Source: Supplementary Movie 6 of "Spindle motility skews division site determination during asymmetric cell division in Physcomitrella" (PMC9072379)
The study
The authors reduce the microtubule-associated protein TPX2 in the moss Physcomitrium patens (Physcomitrella) and film living cells to test what it does in cell division and in leafy shoot (gametophore) development.

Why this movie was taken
It is one example cell from the live imaging of gametophore initials (stem cells of the leafy shoot) in the TPX2-5 HM1 mutant. In this line TPX2-1 to TPX2-4 carry frameshifts and TPX2-5 expression is strongly reduced. No drug treatment is mentioned. There is one greyscale panel, labelled "Microtubules&Chromosomes": tubulin (mCherry) and histone H2B (a red tag) are recorded in the same channel, so brightness alone does not tell them apart. A z-stack (20 µm, 2.5 µm steps) was taken every 5 min by spinning-disk confocal and the best focal plane is shown. The printed clock runs from 0 to 295 min; what 0 min marks is not stated. Yellow scale bar 10 µm.

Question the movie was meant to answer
How do the microtubules and chromosomes of this mutant cell behave over the recording, and what state is the cell in at the end?

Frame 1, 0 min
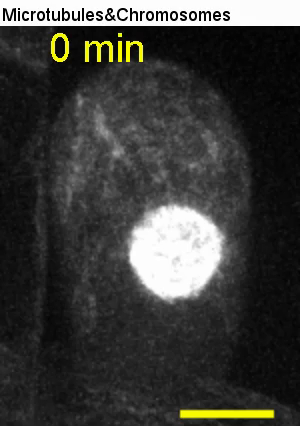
This is a gametophore initial, the stem cell that founds a leafy shoot: a dome-tipped cell about 20 µm wide, bulging from its parent filament. Plant cells lack centrosomes, so when such a cell divides, microtubules nucleated around the nucleus and chromosomes must self-organise into a bipolar spindle. A phragmoplast then builds the cell plate between the daughter nuclei. In moss, this first division is normally oblique and asymmetric, and so helps set up the shoot's body plan. In other systems TPX2 promotes microtubule nucleation near chromatin, bundles spindle microtubules and activates Aurora kinase. The experiment asks how well a cell with very little TPX2 can build a spindle, segregate its chromosomes and complete and position its division.

The cell has not yet entered open mitosis. H2B fills a single, compact, round nucleus about 10 µm across with a sharp boundary, suggesting an intact envelope. The small dark gaps within it could be nucleolar or chromatin-poor regions, or early condensation, but saturation hides chromatin texture, so late G2 and early prophase cannot be separated. Tubulin forms a faint cytoplasmic meshwork with a few thicker strands, mostly between nucleus and tip. No spindle is visible, and no strong microtubule cap stands out against the nucleus.

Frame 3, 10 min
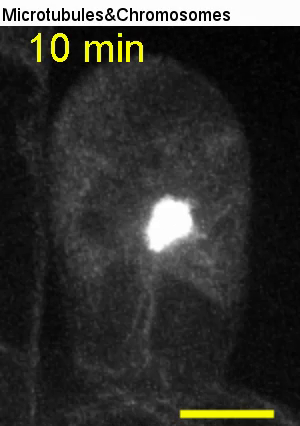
The cell has entered mitosis: within the first 5 min the nuclear envelope evidently broke down, and the round 10 µm nucleus gave way to a ragged chromosome mass with arms projecting from it. That places the 0 min nucleus in late prophase. By 10 min the chromosomes form a tighter, smoother clump about 5 by 6 µm, roughly 3 µm nearer the tip than the nuclear centre had been. They have gathered but show no thin metaphase plate.

The thicker tubulin strands are gone and cytoplasmic signal is more diffuse, consistent with disassembly of the interphase array. Only faint haze and a short wisp border the chromosomes, with no bipolar spindle resolved. Low TPX2 probably weakens microtubule nucleation and bundling here, so the clumping could be either slow congression or collapse with little spindle support; H2B saturation could also mask microtubules among the chromosomes. The paired faint lines running to the cell base are probably a cytoplasmic strand crossing vacuole, rather than spindle fibres.

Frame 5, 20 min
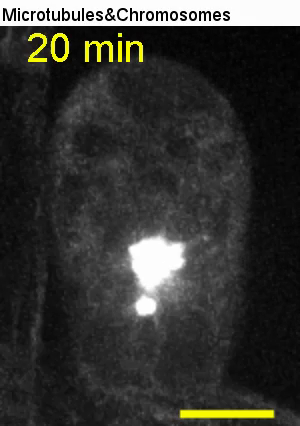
The cell is still in mitosis but has not lined up its chromosomes, and a small part of the H2B-bright mass is being drawn out from the rest toward the base. By 15 min the clump had become a teardrop with a knob at its basal end; by 20 min the knob is a rounded body about 2 µm across, joined to the mass by a narrower, dimmer but still bright neck. It is probably one or a few chromosomes pulled away while still linked to the main group, although a dense tubulin focus cannot be excluded in this shared channel. The very unequal division of the mass argues against normal anaphase.

The main mass has moved about 4 µm toward the base, reversing its earlier shift, and now has projecting corners. Diffuse tubulin around it, clearest beside its basal taper, suggests some local microtubule assembly, but no bipolar spindle is resolved. Scarce TPX2 may leave forces on the chromosomes unbalanced and the apparatus poorly anchored; transport by cytoplasm or actin is another possible cause of the drift.

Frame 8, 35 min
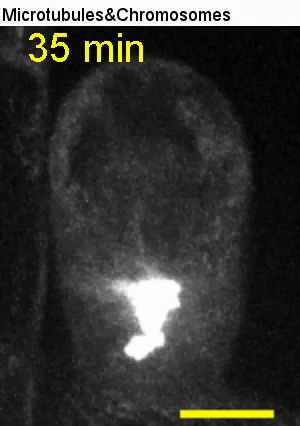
The cell is still in a disordered mitosis at least 30 min after envelope breakdown, with no metaphase plate and no clean separation into two sets. By 25 min the basal knob was no longer visible and the chromosomes formed one broad, ragged clump; by 30 min a knob reappeared on a narrow neck, and by 35 min this basal lump had grown. The stretching at 20 min was therefore not lasting: the piece was drawn back, or left the displayed plane. The joined, very unequal masses look more like stretched, misaligned chromosomes than anaphase.

Tubulin has increased beside the mass, fanning from one tip-facing corner and trailing as a faint strand toward the tip. So microtubules still assemble with little TPX2, but lopsidedly, without two focused poles; saturated H2B could hide others. Unbalanced pulling probably distorts the chromosomes. The mass has also moved another 4–5 µm toward the base, which could reflect poor spindle anchorage or actin- or cytoplasm-driven transport.

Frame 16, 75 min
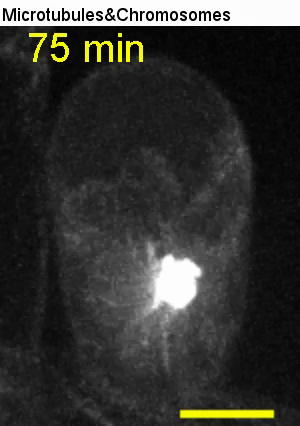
The cell is stalled in mitosis, at least 70 min after its envelope broke down. In other moss cells this step normally leads to anaphase within tens of minutes at most. The stretched chromosomes had recoiled into one clump by 40 min, so the 35 min shape was not the start of segregation. The clump has since been reshaped repeatedly without forming a plate, and a small basal fragment beside it at 70 min is not visible at 75. Unstable attachments probably keep the spindle checkpoint active, though nothing here reports it.

Microtubules can still polymerise and bundle: distinct strands reached toward the tip and one side by 60 min, and now several flank one face of the chromosomes while another runs toward the base. They are sparse and lopsided, with no two opposing poles, as expected if low TPX2 leaves assembly weak and poorly organised. The apical cytoplasm has also emptied of tubulin signal, perhaps because a vacuole expanded there.

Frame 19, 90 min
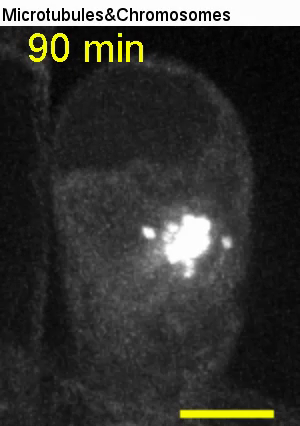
The cell is still in mitosis, about 85–90 min after envelope breakdown, and is losing hold of its chromosomes as a group. One small body lay beside the clump at 80 min and a larger one on its tip side at 85; now two, each about 1 µm wide, flank it on opposite sides while smaller pieces loosen at its edge. Repeated scattering of chromosome-sized bodies makes a tubulin focus less likely than strays. With most chromatin still in one clump, this is not orderly anaphase. Failed attachment or congression probably explains it; cohesion weakening during long arrest, known in animal cells, is another possibility.

At 80 min microtubule bundles left both the tip-facing and basal sides, the closest approach yet to bipolarity, but unfocused. They thinned by 85 and now only haze remains, so bundles form but do not last, unless they left the displayed plane. The clump also moved about 4–5 µm tipward, again suggesting poor anchorage.

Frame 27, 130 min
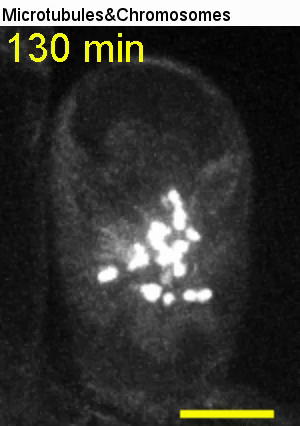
The cell is still in prolonged mitosis, more than two hours after envelope breakdown, and its chromosomes now cycle between scattering and regathering. By 105 min about ten condensed bodies surrounded a shrunken core. By 110 min they had been drawn back together, and at 115 they formed one oblique bar about 9 µm long, the nearest thing yet to a plate, though thick, irregular and with strays beside it. It did not hold: by 125 min most chromatin lay in two clusters of similar size, about 5 µm apart, with strays, and by 130 this arrangement had given way to pieces spread over about 12 µm. The two clusters did not keep separating, so this was not a completed anaphase, although a brief, failed split or loss of sister cohesion cannot be excluded.

The regathering shows that the loss of grouping noted at 90 min was reversible. Microtubules probably still capture and pull chromosomes, but without stable poles to balance those forces. One straight bundle projected tipward at 110 min, and now a fan of fine microtubules spreads from one side of the chromosomes toward the lateral wall, with no matching array opposite. Assembly therefore persists with little TPX2; lasting bipolar organisation does not appear.

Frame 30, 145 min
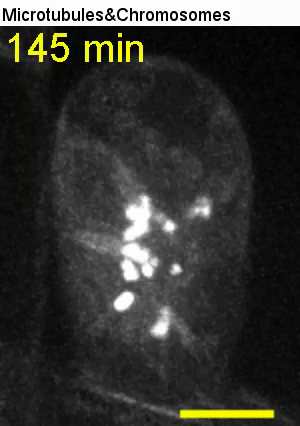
The cell remains in mitosis about 140 minutes after envelope breakdown, and its chromosomes are now more dispersed than before. At 135 min most had been drawn back into one jagged clump, leaving about five strays. By 140 the clump had broken up, and compact bodies and small clusters now span about 15 µm along the cell. A full cycle of gathering and scattering within 10–15 minutes argues for continuing but unbalanced forces rather than passive drift, although focal plane changes could hide some pieces.

Microtubule bundles now leave separate chromosome groups in different directions. One, about 6 µm long, tapers toward the lateral wall where the 130 min fan pointed; another runs tipward and a short one extends from the most basal body. The tapering suggests some local focusing even with little TPX2, but the bundles share no common axis. Chromosome groups are probably being pulled toward several weak, competing poles. I see no phragmoplast and no re-forming nuclei.

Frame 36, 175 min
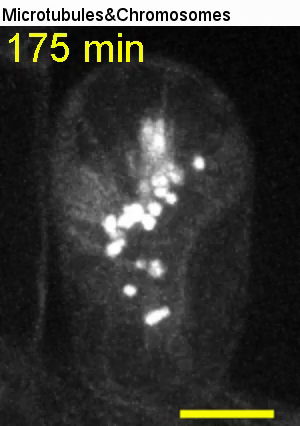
The cell is still in mitosis about 170 minutes after envelope breakdown, and its chromosomes have not regathered into one group during these 30 minutes. A central cluster persists, but single bodies and small clusters stay apart. By 175 min most form a loose oblique chain, with a few stranded toward the base, over about 17 µm. They remain compact, with no re-forming nuclei.

Microtubule arrays are now more persistent than they were at 80–90 min. A fan toward one lateral wall recurs throughout, and a basal bundle comes and goes. A sharp cone points tipward at 165 min, weakens at 170, and by 175 that site holds a bright, streaked body about 4 µm long. This is more likely dense microtubules than chromosomes: in a two-colour movie of a TPX2-5 knockdown filament cell from the same study, a similar dense tubulin mass arises beside scattered chromosomes late in a collapsed mitosis. Chromosomes drawn along it cannot be excluded here. The diverging arrays suggest a multipolar apparatus: scarce TPX2 probably permits local focusing but not integration into two poles, so competing pulls keep chromosomes apart.

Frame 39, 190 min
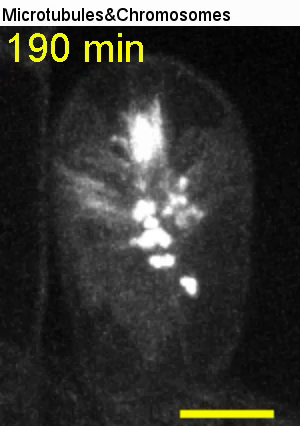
The cell is still in mitosis about 185 minutes after envelope breakdown, and microtubule assembly is becoming concentrated on the tip side of the chromosomes. At 180 min this array was a narrow streaked bundle. By 185 it had several strands, one bright and tapering about 8 µm from a chromosome toward the tip, and by 190 a saturated, fibrous-edged mass about 6 µm long. Its fibrous growth supports reading the 175 min body as microtubules, though chromosomes could be hidden inside. The lateral-wall fan persists at an angle to it, with no matching basal array, so low TPX2 still allows strong bundling but not two opposed poles.

Chromosomes scattered at 180 min, then drew into two side-by-side groups at 185 and a ragged column by 190, so competing pulls probably continue. The tipward mass lies beyond most visible chromosomes and shows no midline. It could be a displaced part of the spindle or the start of a phragmoplast-like array forming away from chromatin; early mitotic exit is possible, but no nuclei are re-forming.

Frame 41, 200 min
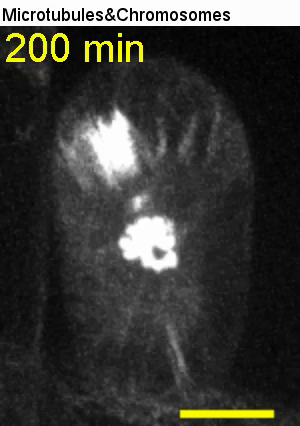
The cell is probably leaving mitosis without having segregated its chromosomes. Pieces spread over about 12 µm at 190 min joined into two connected columns by 195, then one compact, lobed cluster about 6 µm across by 200. Only a small, dimmer body, perhaps a stray or a tubulin focus, lies on its tip side. The group gathered before and came apart again, but never this tightly late in the recording. Its lobes suggest still-condensed chromosomes, with no smooth nucleus yet.

The tipward microtubules have meanwhile widened into a dense block of roughly parallel strands about 8 µm long, shifted toward the lateral wall and clear of the chromosomes, with the lateral fan now against its outer edge. Fine strands also appear across the apical cytoplasm, and one bundle runs toward the base. A misplaced phragmoplast-like array is now the likeliest reading, because its growth coincides with chromosome clustering, as in the two-colour TPX2-5 knockdown cell, where a chromosome-free tubulin block builds up as the chromosomes merge into nuclei. Saturation hides any midline and no cell plate is visible, so a displaced spindle fragment remains possible.

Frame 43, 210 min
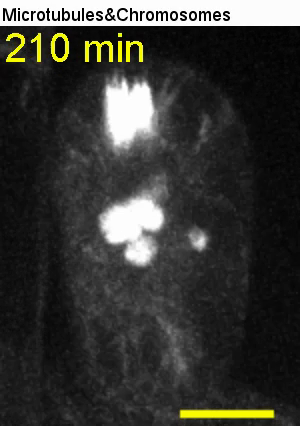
The cell looks increasingly committed to leaving mitosis, with nearly all its chromatin in one undivided group. The H2B cluster has held together through these ten minutes, and its knobbed outline, still ring-like at 205 min, has become three smoother, softer-edged lobes by 210. This suggests chromosomes merging and starting to decondense, probably toward a lobed nucleus, though defocus could also soften the edges. A body about 2 µm across appeared beside the cluster at 205 and now lies about 4 µm from it; if it is a stray chromosome, it could form a micronucleus. The tipward body seen at 200 has faded to haze, so it was more likely a tubulin focus.

The large microtubule array splayed into a V at 205, then became a comb-edged block about 5 by 7 µm, close to the apical wall and some 5 µm from the chromatin. Its parallel strands fit a displaced phragmoplast-like array, but no midline or cell plate is visible. Basal bundles have become more diffuse.

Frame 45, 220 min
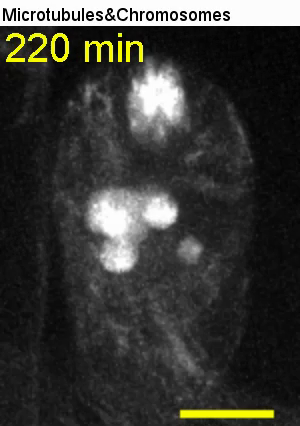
The cell has now very probably left mitosis without dividing its chromatin, and is rebuilding one lobed nucleus with a likely micronucleus beside it. Since 210 min the H2B cluster has expanded from about 7 to 9–10 µm across, and its lobes have become rounder and less saturated, with grainy, dimmer chromatin bridging them. The stray body has also dimmed and widened to nearly 3 µm, as expected of decondensing chromatin. This makes defocus alone a poorer explanation than it was at 210 min. No marker shows the envelope, so its re-formation is inferred.

The apical microtubule array has drifted about 3–4 µm toward the middle of the dome and now abuts the tip wall. It opened into two columns with flanking bundles at 215 min; now only a shallow central dip, notched at both ends, remains between them. A still-filled centre does not exclude a young phragmoplast, since the tubulin block in the two-colour knockdown cell also stayed filled before it cleared and spread. Without nuclei on either side or a visible plate, though, it probably cannot partition this chromatin. Faint strands elsewhere in the cytoplasm and along the apical flank may mark a returning interphase array.

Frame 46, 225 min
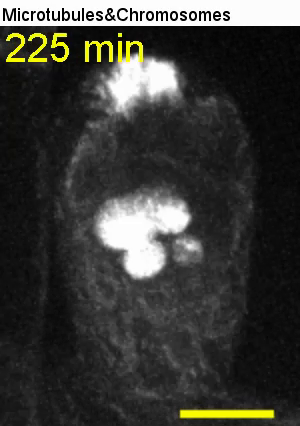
The cell is carrying on with mitotic exit, its chromatin still undivided, while the displaced apical array still resembles a phragmoplast. The main nucleus remains one lobed body about 9–10 µm across, but brighter chromatin now joins its lobes more broadly. Its basal lobe has swung to within about 1 µm of the likely micronucleus, which stays separate at about 3 µm and has uneven chromatin inside.

At the extreme tip, the microtubules form two dense blocks parted by a narrow, slightly dimmer line along the cell's long axis, with fine strands fringing outward on one side. The line could be a phragmoplast midzone, or just a gap between bundles: it is shallow, and saturation limits what it can show. Even if it guides a plate, it has no nuclei on either side, so it would not partition the chromatin.

The basal bundle has given way to a fine, disordered meshwork, and a faint strand lines one lateral wall, consistent with a returning interphase array, although the focal plane may have shifted.

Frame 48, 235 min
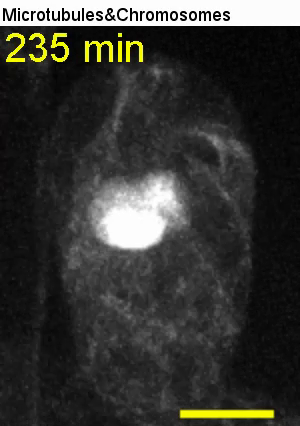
The cell is dismantling its large apical microtubule array while its chromatin consolidates into one undivided nucleus. By 230 min the dense paired blocks had opened into a peaked, much thinner band with one arm reaching about 5 µm toward a lateral wall. By 235 only a faint strand descending about 6 µm from the tip and an arc near the opposite lateral wall remain. Loss from the middle with outward spread resembles phragmoplast expansion and disassembly: in dividing control initials, and in the two-colour knockdown cell with a chromosome-free array, the last phragmoplast microtubules also persist as bands at the cortex. Simple array breakdown or a focal shift could also contribute, and the arc, bordering a dark oval, may just be cytoplasm around a vacuole. No cell plate is identifiable.

The lobes have merged into a broad nucleus about 10 by 8 µm, with a saturated basal part and grainier, dimmer chromatin above, suggesting uneven decondensation or partial defocus. The likely micronucleus lay against it at 230 and is no longer distinct; it may have fused, or be hidden or out of plane. The diffuse cytoplasmic meshwork fits a returning interphase array.

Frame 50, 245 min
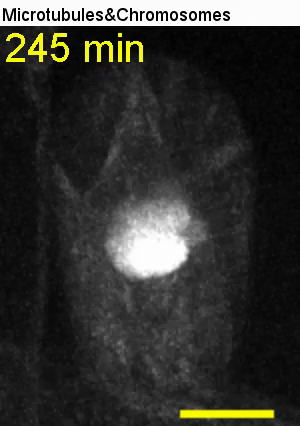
The cell is settling into interphase with one nucleus, so this mitosis appears to have ended without segregation. The H2B mass has rounded from the notched, two-part shape still seen at 240 min into a smoother body about 9 µm across, as expected when a nucleus re-forms around merged chromatin. Its basal side remains saturated while the tip side is dimmer, so decondensation may be uneven, or the nucleus tilted out of focus. A dim bud about 2 µm wide has stayed on its flank since 240; it could be the earlier micronucleus now attached, or simply a nuclear lobe.

The last of the apical array is gone: the arc beside the lateral wall dispersed by 240. Thin strands now diverge from the tip, one about 10 µm long approaching the nucleus. They are probably interphase microtubules in cytoplasmic strands, though a cell plate edge cannot be excluded without a membrane marker. The nucleus has moved about 3 µm toward the base, perhaps pulled along such strands or by actin.

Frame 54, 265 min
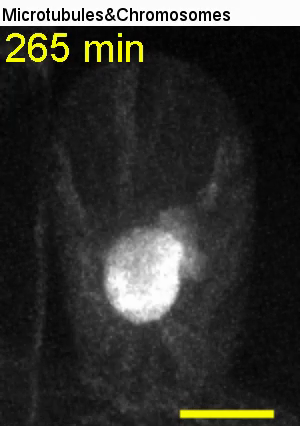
The cell is consolidating its return to interphase with a single, unsegregated nucleus. H2B now fills a smoother oval about 8 by 10 µm, and the flank notch still present at 260 has nearly smoothed out, as expected when chromatin settles inside one envelope. The saturated basal patch gave way to grainier, more even signal at 255–260 min, but bright areas have returned along the basal and lateral margins by 265. Such a quick reversal fits nuclear rotation or a focal change better than steady decondensation. If all its replicated chromosomes were retained, this nucleus holds twice the DNA expected of a daughter. The dim flank material persists, now as an uneven band; it could be a nuclear lobe, attached micronucleus or perinuclear tubulin.

The nucleus has moved another 3–4 µm toward the base, mostly in the last 10 minutes, through microtubule, actin or vacuolar forces. The diverging tip strands have become one axial strand, with others along both flanks. Dark spaces between them fit vacuoles crossed by microtubule-containing cytoplasm. The axial strand could also border a partial plate left by the apical array, but no partition is resolved.

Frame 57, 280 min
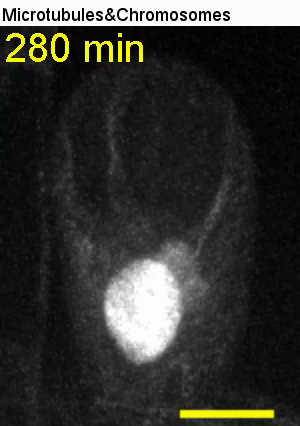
The cell remains in interphase with one undivided nucleus, which it is still moving away from the tip. The nucleus has travelled about another 3 µm toward the base at a fairly steady pace, lengthening to about 10 by 8 µm and tapering at its leading, basal end. Such a shape suggests directional pulling, perhaps by kinesins on microtubules (moss lacks cytoplasmic dynein, PMC5371999) or by actin, though pressure from an expanding vacuole could contribute. H2B has become more widely saturated again, so its brightness cannot be read as chromatin state; nuclear rotation or focus may explain it.

The dim flank material travels with the nucleus, and a thin strand from the lateral wall now ends beside it. Perinuclear tubulin-rich cytoplasm is therefore more likely, but an attached micronucleus remains possible. The axial strand has shifted sideways and bowed around a large, dark apical space, fitting cytoplasm pushed aside by a vacuole better than a firmly anchored plate. No partition is visible.

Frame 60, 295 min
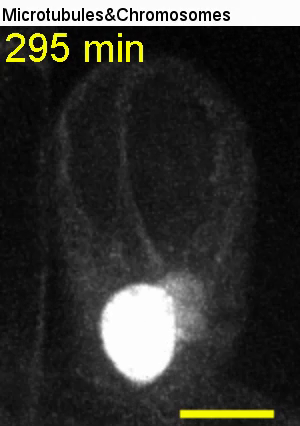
The cell ends the recording in interphase with one undivided nucleus: mitosis ended without segregating the chromosomes into two sets, and no completed partition is visible. The nucleus has moved another 2–2.5 µm toward the base, slower than before, and its tapered basal end has rounded slightly, so the pull or vacuolar push may be easing. H2B is saturated almost throughout, leaving chromatin state unreadable. If every chromosome was retained, the nucleus is now probably polyploid.

The material on its flank has become a bounded, two-lobed body about 4 by 7 µm, brightest at 290 min. That weakens my 280 min preference for perinuclear tubulin; a weakly labelled nuclear lobe or attached micronuclei are again plausible.

The axial strand now runs about 20 µm from the tip to where this body meets the nucleus, between two dark spaces. It fits microtubules in a transvacuolar strand linking nucleus and cortex: another initial of this mutant, filmed after a basal phragmoplast, grew similar tip-to-nucleus strands between dark apical spaces. Without a membrane or wall marker a partial plate cannot be excluded. Low TPX2 thus left microtubule assembly possible, but not a stable bipolar spindle or successful division here. Other initials of this mutant do build spindles and separate their chromosomes, so collapse is one possible outcome rather than the rule.

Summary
A plant cell without centrosomes must organise microtubules around its chromosomes into a bipolar spindle, separate two chromosome sets, then build a cell plate with a phragmoplast. This TPX2-depleted initial entered mitosis by 5 min but never visibly aligned its chromosomes stably. They clumped and stretched (10–75 min), shed strays (80–90), then repeatedly scattered and regathered (105–195), with one brief arrangement into two similar clusters at 125 min that did not last. Microtubules still assembled, first as sparse, lopsided bundles, later as fans and cones pointing in different directions. Unbalanced pulls from weak, competing poles probably moved the chromosomes.

From about 175 min, a dense array grew on the tip side, away from most chromatin. The chromosomes collapsed into one cluster at 200 min, which softened and expanded by 220. The apical array became phragmoplast-like, paired at 215–225, and was largely gone by 235–240. The chromatin rounded into one main nucleus by 245, which moved toward the base while strands and probable vacuoles filled the apical cytoplasm.

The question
The movie answers this largely, but not fully. Chromosomes went through roughly 195 min of disordered mitosis with no lasting plate or sustained two-set anaphase (90, 130, 190 min), then merged (200–220). Other initials of this mutant and controls, filmed by the same authors, separate their chromosomes within about 15–30 min of envelope breakdown. Microtubules formed bundles and a displaced apical array (190–225), but no stable bipolar spindle was resolved. At 295 min the cell is in an interphase-like state with one large nucleus and no identifiable partition, so division apparently failed. The nucleus is probably polyploid, but DNA content was not measured. A dim two-lobed body beside it, saturation, the shared channel and single displayed plane leave micronuclei, hidden microtubules and a partial plate unresolved.

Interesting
1. The dense apical array matured apart from the chromatin, without nuclei on both sides (190–230 min). A two-colour movie of a TPX2-5 knockdown filament cell shows the same sequence: chromosomes scatter, a chromosome-free tubulin block forms beside them, then spreads to the cortex as they merge into nuclei. Phragmoplast-like assembly may thus not need segregated chromosomes, though such arrays need not build a plate: moss cells with lagging chromosomes after kinetochore depletion make phragmoplast-like arrays but no plate (PMC6433463). Good confidence that the array is microtubules, moderate that it is phragmoplast-like; test with a midzone marker such as MAP65 and a plate dye such as FM4-64.

2. The chromosomes merged after more than three hours of arrest. This could be checkpoint slippage, or checkpoint satisfaction without bipolarity. Confident of exit without lasting segregation, unsure of cause; follow Mad2 or BubR1 and cyclin B reporters, and inhibit Mps1. DNA quantification and centromere labelling would test ploidy.

3. The nucleus moved about 12 µm toward the base between 235 and 295 min, as dark apical spaces enlarged. Pulling by kinesins or actin, or vacuolar pushing, could relocate it, perhaps affecting the next division site. Confident of movement, unsure of force; label vacuole and actin, compare controls, and depolymerise actin or microtubules after mitotic exit.

